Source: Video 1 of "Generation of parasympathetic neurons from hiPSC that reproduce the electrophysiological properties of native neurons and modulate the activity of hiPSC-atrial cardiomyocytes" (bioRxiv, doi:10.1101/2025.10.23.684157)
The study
The authors describe a protocol for making parasympathetic neurons from human induced pluripotent stem cells (hiPSC), and a 2D coculture in which hiPSC-derived atrial cardiomyocytes are plated onto mature neurons on coverslips and kept together for about a week. They use calcium imaging to test how the two cell types interact, including with nicotine.

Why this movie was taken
It is an example calcium recording of cardiomyocytes in coculture with the neurons. By the methods, cells were loaded with the dye Fluo-4 AM (1 µM, 20 min; brighter when calcium rises). The dye is not cell-type specific, so either cell type may be visible. Single greyscale panel, no labels. Recordings in the study lasted 20 s, at baseline and again after 1 min of nicotine (20 µM); the caption mentions no drug, so this is probably a baseline recording, but that is not stated. The neuron line, frame interval, playback speed and scale are not given. Many of the file's 1000 frames are duplicates.

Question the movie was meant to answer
Does the calcium signal of the cardiomyocytes in coculture change over time, and if so where and in what temporal pattern?

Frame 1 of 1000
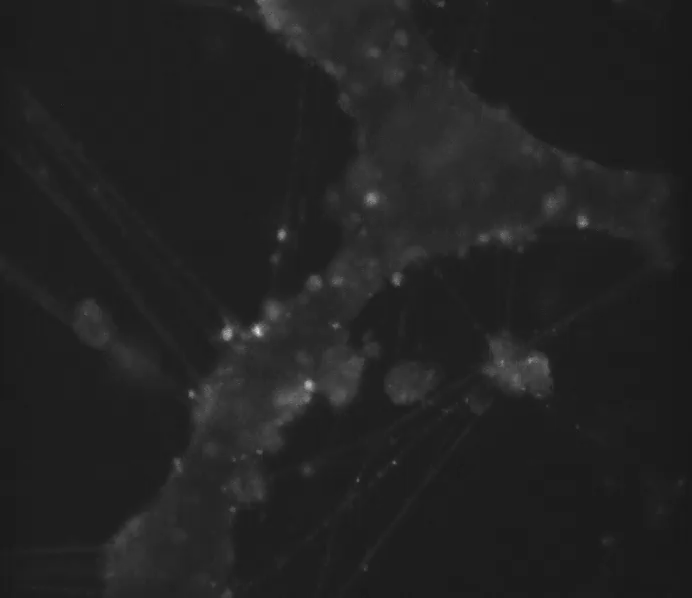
The coculture has assembled into a thick, branching band of tissue, with thin straight fibres that look like neurite bundles leaving it to cross the bare glass toward small cell clusters beside it. Fluo-4 loads both cell types, so identities rest on shape alone: the band could be atrial cardiomyocytes joined to one another, neurons gathered into a ganglion-like mass, or both.

In cardiomyocytes generally, each action potential opens L-type calcium channels, the entering calcium triggers ryanodine receptors to release more from the sarcoplasmic reticulum, and SERCA and the sodium-calcium exchanger then clear it. Gap junctions spread the beat, so coupled cells should brighten almost as one. Parasympathetic neurons can slow atrial pacing by releasing acetylcholine onto M2 receptors, while nicotine excites the neurons themselves; in an earlier human coculture nicotine slowed beating only through such neurons (PMC7289887). The recording tests whether, where and how rhythmically calcium rises.

At this moment most of the band is dim, but a lobe of cells on its inner margin and the outer half of the detached compact cluster stand out, which would fit raised calcium there, though one frame cannot separate activity from heavier dye loading. The small round bodies along the band's margins are also bright; they could be neuronal somata, or rounded, stressed cells with high calcium or concentrated dye.

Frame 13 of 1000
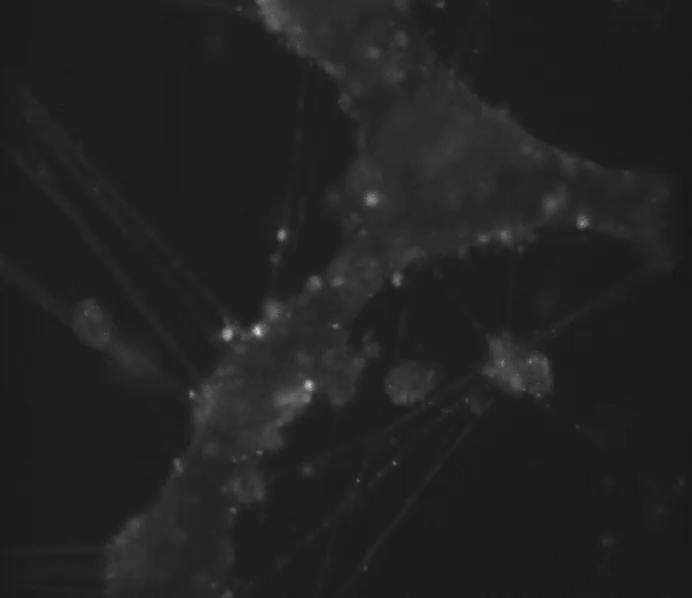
The lobe of cells on the band's inner margin is clearing calcium from its cytosol. It gains slightly over the first frames, then its Fluo-4 signal falls steadily until it is little brighter than the tissue beside it. The detached compact cluster's outer half peaks a little later and fades more modestly, still well above rest at the end. Neighbouring cells and the round body between the two barely change, and outlines stay put, so bleaching or loss of focus is unlikely.

These look like calcium transients that began just before the recording, caught at their peaks and in their falling phase. If these are cardiomyocytes, SERCA and the sodium-calcium exchanger are probably doing the clearing; neurons would use related pumps, and shape cannot decide between them. One decline in each place does not show that the two are coupled.

The wider band stays still, so this activity is local, not a beat shared across the tissue.

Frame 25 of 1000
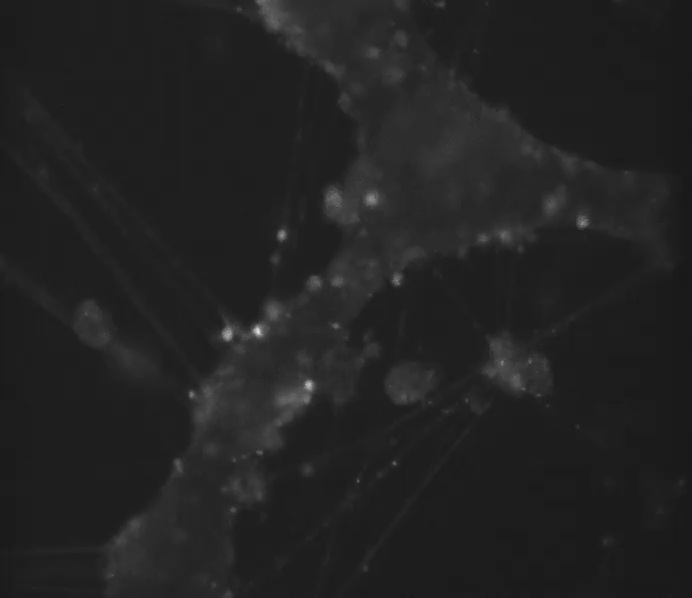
A second site now fires: a small group of cells on the band's opposite margin, further along it, starts a calcium transient of its own. These cells were barely distinguishable from the tissue until about midway through the interval; then their Fluo-4 signal climbs within a few frames, strongest in the rounded outer part and weaker in the portion joining the band. Outlines hold still, so this is calcium rising rather than cells moving into focus.

The abrupt rise fits voltage-gated calcium entry, probably amplified by sarcoplasmic reticulum release if these are cardiomyocytes; a neuron firing a burst could look similar.

The transient stops short of the adjacent bright round cell and the broad band, so any electrical coupling to them is not carrying a visible response. Meanwhile the first lobe and the outer half of the compact cluster keep dimming toward rest. The sites are therefore out of phase, which suggests separate pacemakers or a long conduction delay; one event cannot tell which.

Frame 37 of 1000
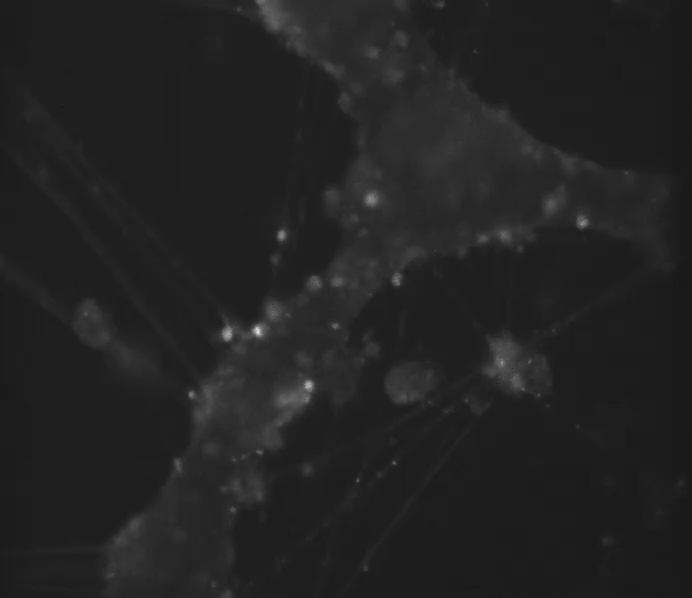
The second site now completes its transient: the small group of cells on the band's margin pumps its calcium back down, and by the end it is barely brighter than the tissue it joins. This is the first event seen from rise to recovery. Its rise took a few frames, its fall most of this interval, as expected when channels admit calcium quickly and pumps and exchangers remove it more slowly. Both cardiomyocytes and neurons can show this shape. The bright round cell beside it stays constant throughout, so its brightness is probably standing dye or calcium load rather than firing.

As that site recovers, the inner half of the detached compact cluster brightens late in the interval while its outer half stays low. The cluster therefore seems to hold at least two groups of cells that signal separately. The first lobe has not fired again, and the broad band still shows no shared beat. The order of firing alone does not show that one site triggers another.

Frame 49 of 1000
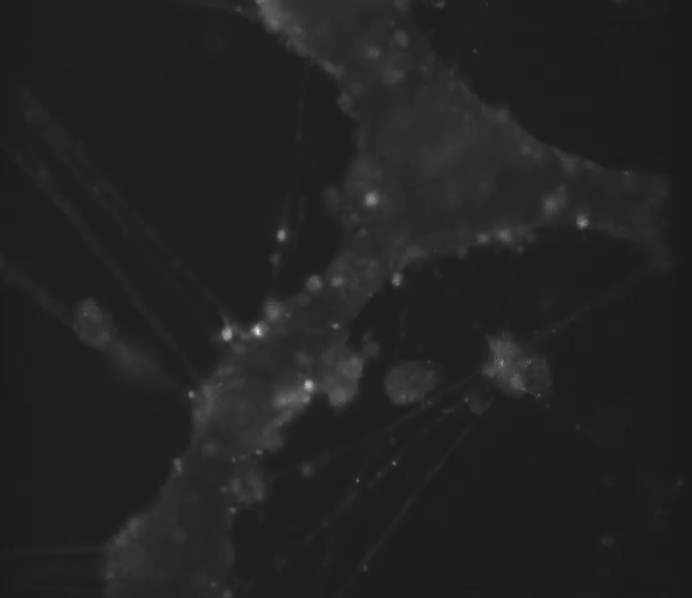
The lobe on the band's inner margin fires again, so it is a repeatedly active site. Its cells finish the previous recovery and rest, almost matching the tissue beside them, for most of the interval. Then their Fluo-4 signal climbs within the last few frames across nearly the whole lobe, close to the height it had at the start. That fast, lobe-wide rise fits one regenerative event shared by coupled cells. In cardiomyocytes it would be calcium entry plus sarcoplasmic reticulum release after an action potential, although a burst in clustered neurons remains possible. A second firing suggests a pacemaker or repeated input, but a rhythm needs more intervals.

The rise stops at the band and at the round body nearby. The compact cluster's inner half is meanwhile only part-way through its recovery, clearing calcium much more slowly than the lobe or the second site did, which suggests cells with weaker calcium removal or longer-lasting activity. Its outer half shows no clear rise with the lobe. The second site stays at rest after its recovery. The sites still look independently timed, with no shared beat in the broad band.

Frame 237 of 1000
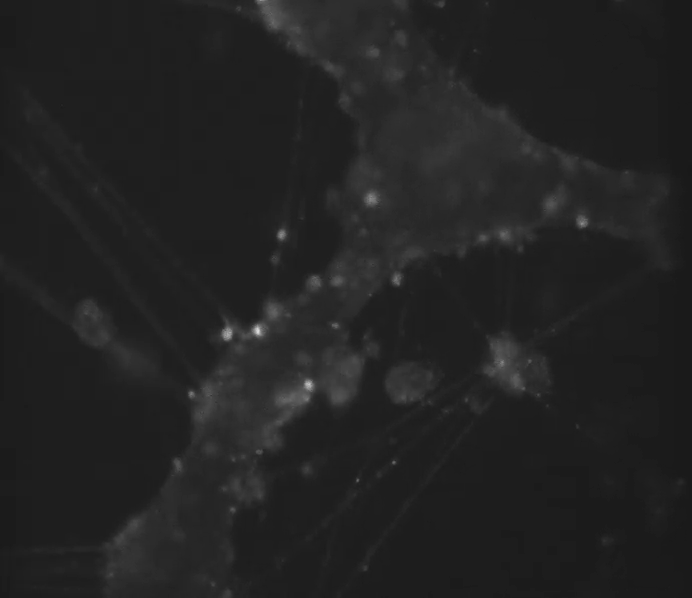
All the active sites keep cycling, so the coculture sustains repeated, local calcium firing. The lobe on the band's inner margin fires four more times, the last just as the interval ends, with almost equal waits of about 48 frames. That regularity suggests a steady local pacemaker, although the frames do not give a rate in seconds.

The second site fires more slowly. It first leads the lobe, by less each cycle, until in the cycle before last the two rise together. The compact cluster's outer half fires at almost the same moment, and all three clear their calcium together. The cluster's inner half keeps a slower rhythm and brightens later, just before the lobe. A shrinking lead argues against a fixed conduction delay and for separate oscillators of different period, probably weakly linked at most. Neurite input could also contribute, but is not visible here.

The round body between the lobe and the cluster now fires for the first time: the part facing the cluster brightens abruptly and recovers, shortly before those three sites fire together, while the rest changes little. It probably holds a separately excitable group of cells, muscle or neuronal, that fires less often. The broad band and the steady bright cell remain unresponsive, so there is still no tissue-wide beat.

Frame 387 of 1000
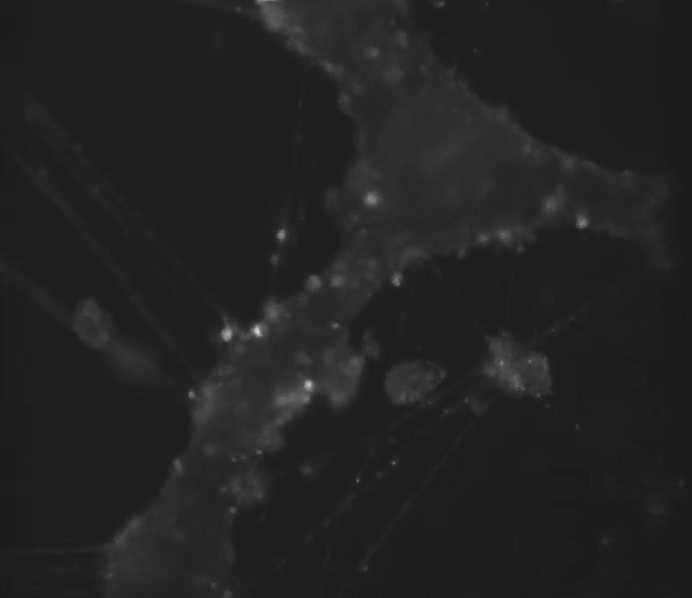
The coculture keeps firing locally, and the round body between the lobe and the compact cluster fires again. The part of it facing the cluster brightens abruptly, then loses most of its Fluo-4 signal while the rest changes little. The same part fired once before, about 186 frames earlier, while the cluster's outer half fired three times between. It is therefore excitable but seldom reaches threshold, and nothing yet shows whether it is muscle or nerve.

In the latest cycle, the lobe clears its calcium, then the second site fires, followed by the round body, the cluster's outer half and the lobe again. The lobe's wait remains close to its earlier ones, supporting a regular local pacemaker. The second site, which had fired together with the lobe, now lags further behind it each cycle and fires only once the lobe has largely recovered, and the cluster's outer half only just precedes the lobe. Those changing phases favour separate oscillators over one travelling wave, though weak or intermittent coupling remains possible. The broad band still shows no shared beat.

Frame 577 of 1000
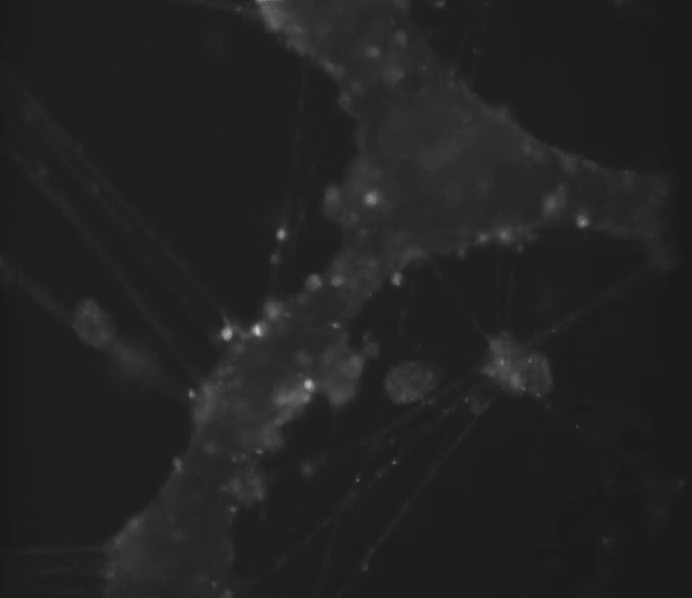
The coculture keeps firing locally, and the lobe on the band's inner margin and the second site on the opposite margin again fire almost in step. Both are clearing calcium at the start of the latest cycle, rest through its middle, then fire within a few frames of each other and fall together, the second site starting slightly first. The lobe's wait is close to its earlier ones, so its pacing has held.

The two sites last fired together near frame 188. Since then the lobe has completed eight cycles and the second site seven, so the lobe has gained one whole beat and met it again. That is what two oscillators with different, steady periods would do, without either driving the other; temporary coupling or shared input is still possible, but is not needed.

The compact cluster's outer half fires clearly before both and is already recovering when they peak, a longer lead over the lobe than last time. That argues against a fixed relay from cluster to lobe. The round body shows no clear transient, consistent with rarer firing, and the broad band still shows no shared beat.

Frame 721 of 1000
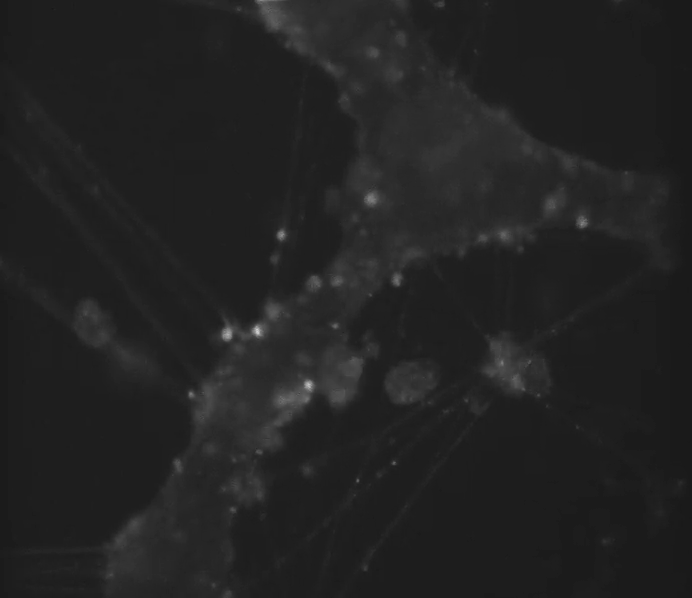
The lobe on the band's inner margin and the second site on the opposite margin have fallen out of step again. In the latest cycle the lobe clears its calcium, and the second site then fires late in the lobe's recovery. It has itself recovered before the lobe fires again. Their earlier match therefore looks more like separate oscillators drifting through phase than lasting coupling, though intermittent input could also shift their timing. The lobe's wait is still close to its earlier ones, so its local pacing has held.

Both halves of the compact cluster now rise together, within a few frames of the second site, and the part of the round body facing the cluster fires soon after. Since the two halves touch, their match could reflect coupling, but the inner half fired alone earlier in this interval, so it does not follow every beat of the outer. The round body is repeatedly excitable, and it now follows the cluster's outer half where earlier it led, which weakens the idea of a fixed relay between them. The broad band still shows no shared beat, and shape alone cannot tell whether the firing cells are cardiomyocytes or neurons.

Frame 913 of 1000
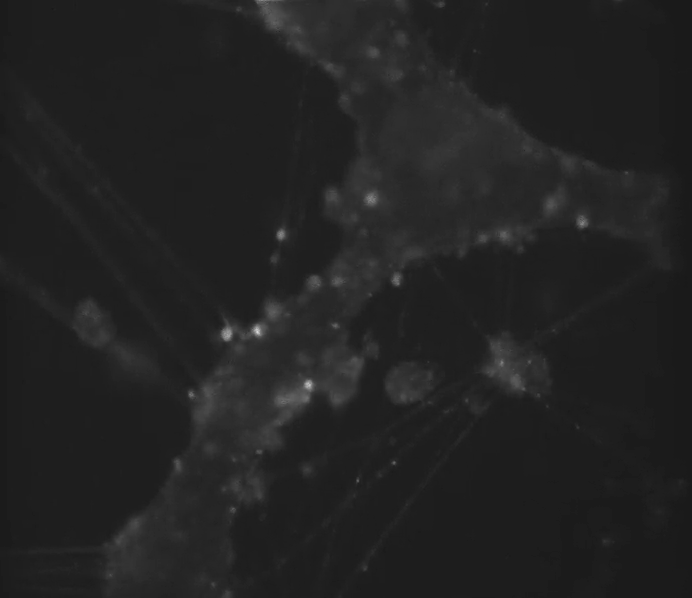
The lobe on the band's inner margin and the second site on the opposite margin have come back almost into step, after a stretch apart. In this cycle the lobe clears its calcium and rests, the second site fires, the lobe follows just behind, and both then decline. Their return to a near-match, with the lobe again a beat ahead overall, fits separate oscillators with different periods drifting in and out of phase, although intermittent coupling or shared input remains possible.

Both halves of the compact cluster fire together well before either, and the outer half has largely recovered when they rise. Last time the outer half rose with the second site, so those two are not locked. The round body fired once more in this interval, about 20 frames behind the outer half, and is quiet in the latest cycle.

The lobe's wait is still close to earlier ones and its recovery looks as complete, so pumps and exchangers are keeping up with repeated calcium entry. Small bright cells on the band beside it are displaced very slightly just after each of its calcium rises and then return, a local twitch that suggests the lobe contains contracting cardiomyocytes. The broad band shows no shared beat. Rhythmic activity is thus local, and any neuronal influence remains unresolved.

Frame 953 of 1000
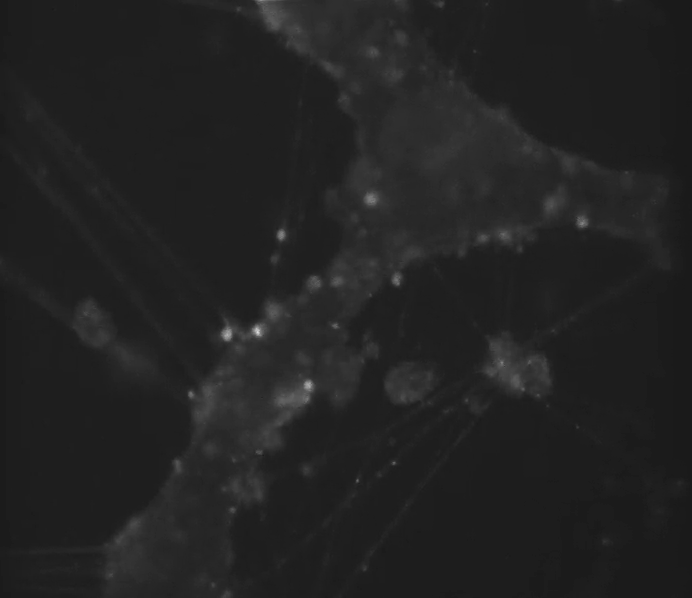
The lobe and the second site finish clearing the calcium from their near-matched transients and fall quiet, and the compact cluster's outer half then fires alone. Both sites on the band dim together until they almost merge with the tissue around them. The second site is still at rest when the interval ends, while the lobe has just begun to brighten, probably the first moment of its next transient, since its usual wait has passed. The cluster's outer half stays low until past the midpoint, then brightens abruptly, most strongly along its outer rim, and is already fading by the end.

Its rise is again faster than its decline, as expected if channels and internal stores deliver calcium quickly and pumps and exchangers remove it more slowly. Because it fires while both band sites are near rest, it needs no simultaneous transient in either, which supports its own pacemaker, though delayed or unseen neurite input could still trigger it. The round body shows no clear transient, and the broad band still has no shared beat.

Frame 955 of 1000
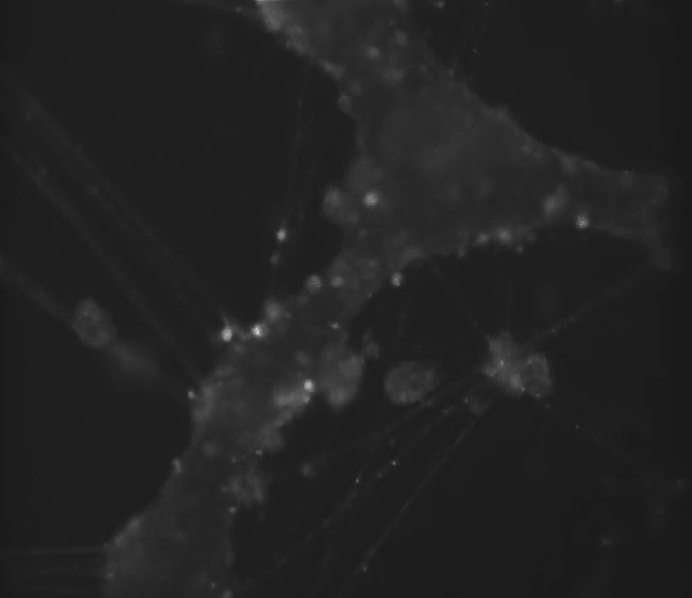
The lobe on the band's inner margin and the second site on the opposite margin now fire together, both reaching clearly raised calcium within two frames. The lobe has a slight head start: it was already beginning to brighten while the second site was still at rest. Outlines hold still and the tissue between them stays dim, so these are two local calcium releases, not a visible wave crossing the band. The rise spans nearly the whole lobe at once, as expected if its cells are electrically coupled and an action potential opens calcium channels in all of them.

This is a second near-match in a row, but with the order reversed, since the second site led last time. A faster lobe overtaking a slower second site would do exactly this, so drift fits well; shared input or brief coupling through tissue that shows no transient remains possible. The compact cluster's outer half fired first again and has mostly recovered; with its changing lead, that does not establish it as a trigger. The round body and broad band stay quiet.

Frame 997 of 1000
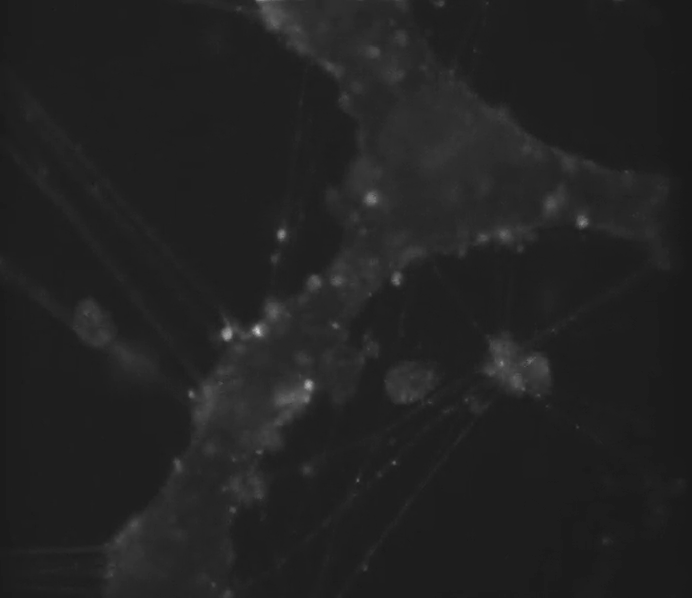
The lobe and the second site complete another near-matched transient, and the two halves of the compact cluster then fire one after the other. The second site is still gaining calcium when the lobe is already near its peak, so here it peaks slightly later. It had led in the previous cycle. That change in order fits a faster oscillator sliding past a slower one better than one site driving the other.

Both sites dim together and are close to rest by about mid-interval, then stay quiet, probably while SERCA and membrane exchangers hold calcium low until the next spontaneous firing. The cluster's inner half fires shortly before mid-interval and clears its calcium slowly, while its outer half stays low until its own abrupt rise in the last few frames. The outer half therefore needs no simultaneous transient on the band, and the inner half can fire without it although they touch.

The round body and broad band stay quiet. Calcium in this coculture therefore changes rhythmically but in separate, local groups. Only the faint twitch of tissue beside the lobe in earlier beats points to a cell type, muscle; the recording cannot settle the others or any neuronal control.

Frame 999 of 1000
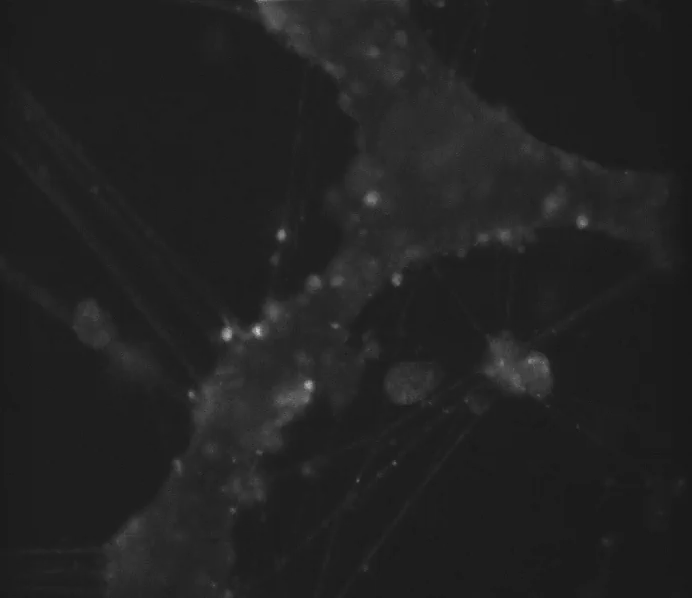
The compact cluster's outer half is still gaining calcium: its Fluo-4 signal climbs further within two frames, most clearly along the outer rim, while its inner half continues to recover from its own earlier transient. The steep continued rise fits regenerative calcium entry, probably with release from internal stores, confined to one group of cells. The peak and recovery may lie beyond the recording.

The lobe on the band's inner margin and the second site stay at rest. Judging from its earlier waits the lobe's next transient is almost due, and it would again follow the cluster's outer half closely, but it has not begun. Fine texture shifts and a faint overall dimming in this last frame are compression rather than biology.

The round body and broad band stay quiet. The recording therefore ends with one local group in its upstroke, another recovering beside it, and no beat shared by the tissue.

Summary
In this coculture, small groups of excitable cells fire repeated calcium transients while the broad tissue band around them stays quiet. During each transient, Fluo-4 signal rises within a few frames and falls more slowly, as expected when channels, probably with internal stores, admit calcium quickly and pumps and exchangers clear it. Each main site keeps its own period: the lobe on the band's inner margin about 48 frames (46 to 49, the steadiest), the second site on the opposite margin about 55, the compact cluster's outer half about 62, and its inner half about 94, with a slower decay. Peak height and resting level hardly drift.

The lobe and second site coincide near frames 188, 566 and 954. Between matches the lobe completes eight cycles and the second site seven, so they drift steadily through phase. The round body fires only at about frames 172, 357, 691 and 826. A dim, out-of-focus group beyond the cluster also fires five times, irregularly. Separate pacemakers, weakly linked at most, explain this best. The frame interval is not given; only if the 1000 frames span one 20 s recording would the lobe fire about 63 times a minute, the second site 55 and the outer half 48.

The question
The movie largely answers this. Calcium clearly changes over time, as rhythmic local transients at the lobe, the second site and both halves of the compact cluster, and occasional ones at the round body. No wave or shared beat crosses the broad band, where no signal follows any site's rhythm.

Fluo-4 loads both cell types, so brightness alone does not identify the firing cells. The authors' caption calls this spontaneous activity of the cardiomyocytes. Their steady rhythms fit that, as does a slight twitch of tissue beside the lobe. The quiet band, with neurite-like bundles leaving it, may be mostly neurons; human stem-cell-derived autonomic neurons showed rare spontaneous activity elsewhere (PMC7289887). Without a neuron-free control or a marked drug addition, the movie cannot show neuronal influence.

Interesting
1. The lobe and second site meet and part on a regular eight-to-seven schedule, with the second site leading before the last match and the lobe leading at it. They probably have independent pacemakers, and matched beats here are coincidence rather than synchrony. I am fairly confident. Recording before and after a gap-junction blocker would test for coupling.

2. The cluster's inner half fires twice for every three beats of its outer half, ten intervals against fifteen, and every second inner beat falls within about six frames of an outer beat. Touching groups could be weakly coupled at a three-to-two ratio, or their periods may match by chance. I am moderately confident of the pattern and unsure of the cause. Longer recordings, and staining the recorded field for troponin T, peripherin and connexins, would test this.

3. Small bright cells on the band beside the lobe shift by a fraction of a pixel just after the lobe's calcium rises, in all 18 beats examined, then return; tissue on the lobe's other side does not. That lag fits excitation-contraction coupling, so the lobe is probably muscle. I am moderately confident, since the shift is tiny and the file compressed. Brightfield motion tracking with calcium imaging, with and without a contraction inhibitor, then nicotine with or without hexamethonium and atropine, would test the muscle identity and the neuronal input.

